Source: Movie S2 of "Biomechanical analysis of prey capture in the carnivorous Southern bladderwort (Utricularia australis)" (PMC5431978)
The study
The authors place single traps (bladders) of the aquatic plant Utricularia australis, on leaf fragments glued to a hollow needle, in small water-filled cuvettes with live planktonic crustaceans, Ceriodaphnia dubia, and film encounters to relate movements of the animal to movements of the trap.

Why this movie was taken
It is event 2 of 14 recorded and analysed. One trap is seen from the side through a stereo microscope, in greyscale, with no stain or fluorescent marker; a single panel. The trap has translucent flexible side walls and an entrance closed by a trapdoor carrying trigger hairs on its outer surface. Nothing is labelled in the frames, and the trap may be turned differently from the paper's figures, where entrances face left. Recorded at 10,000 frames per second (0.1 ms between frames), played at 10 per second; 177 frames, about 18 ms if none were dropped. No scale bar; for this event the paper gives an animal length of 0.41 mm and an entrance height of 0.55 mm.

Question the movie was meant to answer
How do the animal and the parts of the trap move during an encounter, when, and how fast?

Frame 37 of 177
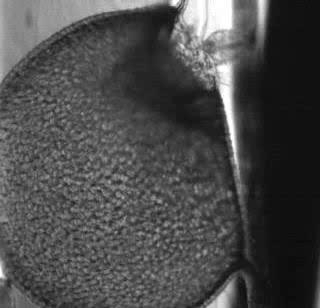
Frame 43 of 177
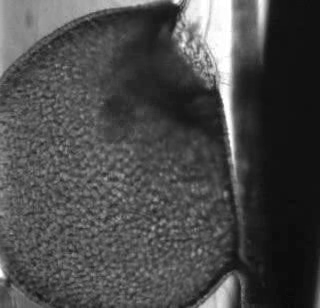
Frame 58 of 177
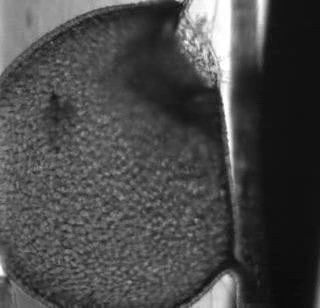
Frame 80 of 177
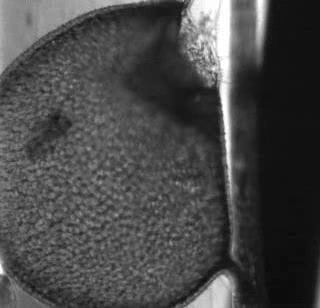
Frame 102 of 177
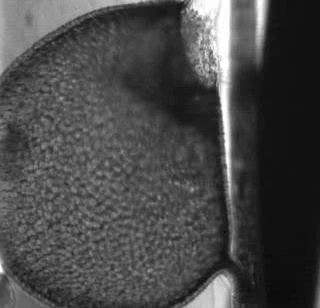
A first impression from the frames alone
Prey brakes, pivots nearly on the spot, then is set moving again toward the back wall. Frames show the animal's shadow almost stopped by about frame 58. Its long axis then swings by tens of degrees with little net travel, and its dark-spotted end tilts toward the entrance. From about frame 73 the whole body travels away from the entrance until about frame 98. The notes put the peak near 0.3 m/s, scaled by published body length. A single inflow pulse would predict continuous slowing. Turning first and travelling later is inferred to fit a body caught in a vortex or in flow returning from the back wall. A limb stroke or escape response is the alternative, although the dark-spotted end, possibly the head, trails. The movement would carry prey away from a door that probably still stands open, so it may help retention. Looping of prey is known in other Utricularia, but the pause and restart is not explained by the background.

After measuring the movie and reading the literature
Captured water flea stops, pivots, then moves again
In 3 of 5 bladderwort captures measured or viewed here, the sucked-in water flea almost stops inside the trap and about one millisecond or more later is carried on again while turning, probably by water still circulating; the paper already plots the stop and restart.

No tracer, dead-prey or second-view test exists in this data set, so what drives the movement is inferred. The movement itself is clear. In Movie S2 the water flea enters at about 1 m/s, falls to 0.02 m/s by frame 57, stays below 0.08 m/s for about 1.4 ms, then reaches 0.30 m/s at frame 81 before slowing near the back wall. While nearly stopped it swings about 40 degrees, the dark-spotted end moving toward the entrance; after travelling it turns back about 30 degrees, which the first reader missed. The pause is really a small hook. Trap drift and compression are too small to make it.

It repeats in 2 of 4 other movies opened. The same measurement gives a fall to 0.42 px/frame and a return to 3.0 in S13, and 2.1 then 15.2 in S6. The turning differs: S13 turns steadily into a loop, and in S6 the swing and counter-swing come during travel, not before. S10 and S3 show no restart. In the authors' 14 plots, 3 have a clear second hump and 2 a weak one. It is therefore a minority behaviour.

The best reading is that water still moving in the trap carries the animal. It goes tail-first at hundreds of body lengths per second, and an antenna-like process is evident only after the speed peak, so a swimming stroke is unlikely. In S10 a body caught earlier, at rest before firing, is moved at about 0.3 m/s and turned about 85 degrees, well above trap drift. That it was passive rests on the authors' statement that captured animals stayed motionless or only twitched. This body slows almost steadily, so it shows that flow can carry and turn prey, not that flow makes them pause and restart. A single vortex does not explain the reversed turning, and flow straight back from the rear wall has the wrong direction. A delayed inflow remains possible because the door was still re-closing.

The source paper already plots the core result. Fig. S2 has the pause at about 3-5 ms and a second hump at 5-6.5 ms, and its 0.4 mm distance step matches mine; Fig. 2 outlines show both clusters. The text leaves this event's restart and pivot undescribed but says swirls probably carry prey further. A review describes prey rotating and looping away from the entrance. The retention benefit is weakened by the finding that non-looping prey were held equally. What is left over is small: a two-way turn in 2 of 5 movies.

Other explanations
Second or delayed inflow pulse from door or side walls, about 13%: for, the authors' timing has the door re-closing until about 11 ms; against, wall texture shows only decaying drift at frames 73-85, but bulging along the line of sight is invisible, so untested.
Swimming or escape stroke, about 6%: for, the animal was alive on entry; against, tail-first travel, about 700 body lengths/s, and an antenna-like process that becomes evident only at frames 82-98 on the trailing side, after the peak.
Depth motion mistaken for a pause, about 3%: length and darkness stable, rotation continues; no second view.
Tracking or video artefact: rejected; visible by eye and in the authors' independent centroid tracking.

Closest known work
PMC5431978 (source, opened): same event; pause and restart plotted in Fig. S2, swirls invoked in general. Left over: the angle record with its counter-turn, and the earlier-caught body in S10 used as a passive marker.
PMC4717191 (review, loop/swirl passages opened): prey 'often rotates and loops inside the trap in a motion away from the entrance', rotation likely induced by animal shape. Same class of movement in U. inflata; no pause and restart in the passages read.
PMC13524955 (CFD of C. dubia drag, keyword passages opened): drag at a virtual entrance; lumen motion not treated in those passages.
PMC5608911 and PMC9223663: seen in searches only, not opened. Vincent et al. 2011 (original looping record) known only through the source and review.

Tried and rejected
Spliced or repeated frames (none). Trap drift as cause (too small). Depth motion from length and darkness (no sign). First tracking of S6 and S13 failed through a wrong start point and merging with debris; redone with a fixed background and checked on overlays. S2 tracking beyond about frame 105 is unreliable (body cut by the frame edge), so nothing is claimed there. Phase correlation of the S10 body window mostly follows wall texture and was not used for the body. Retention role: not supported, since the source found non-looping prey retained equally.

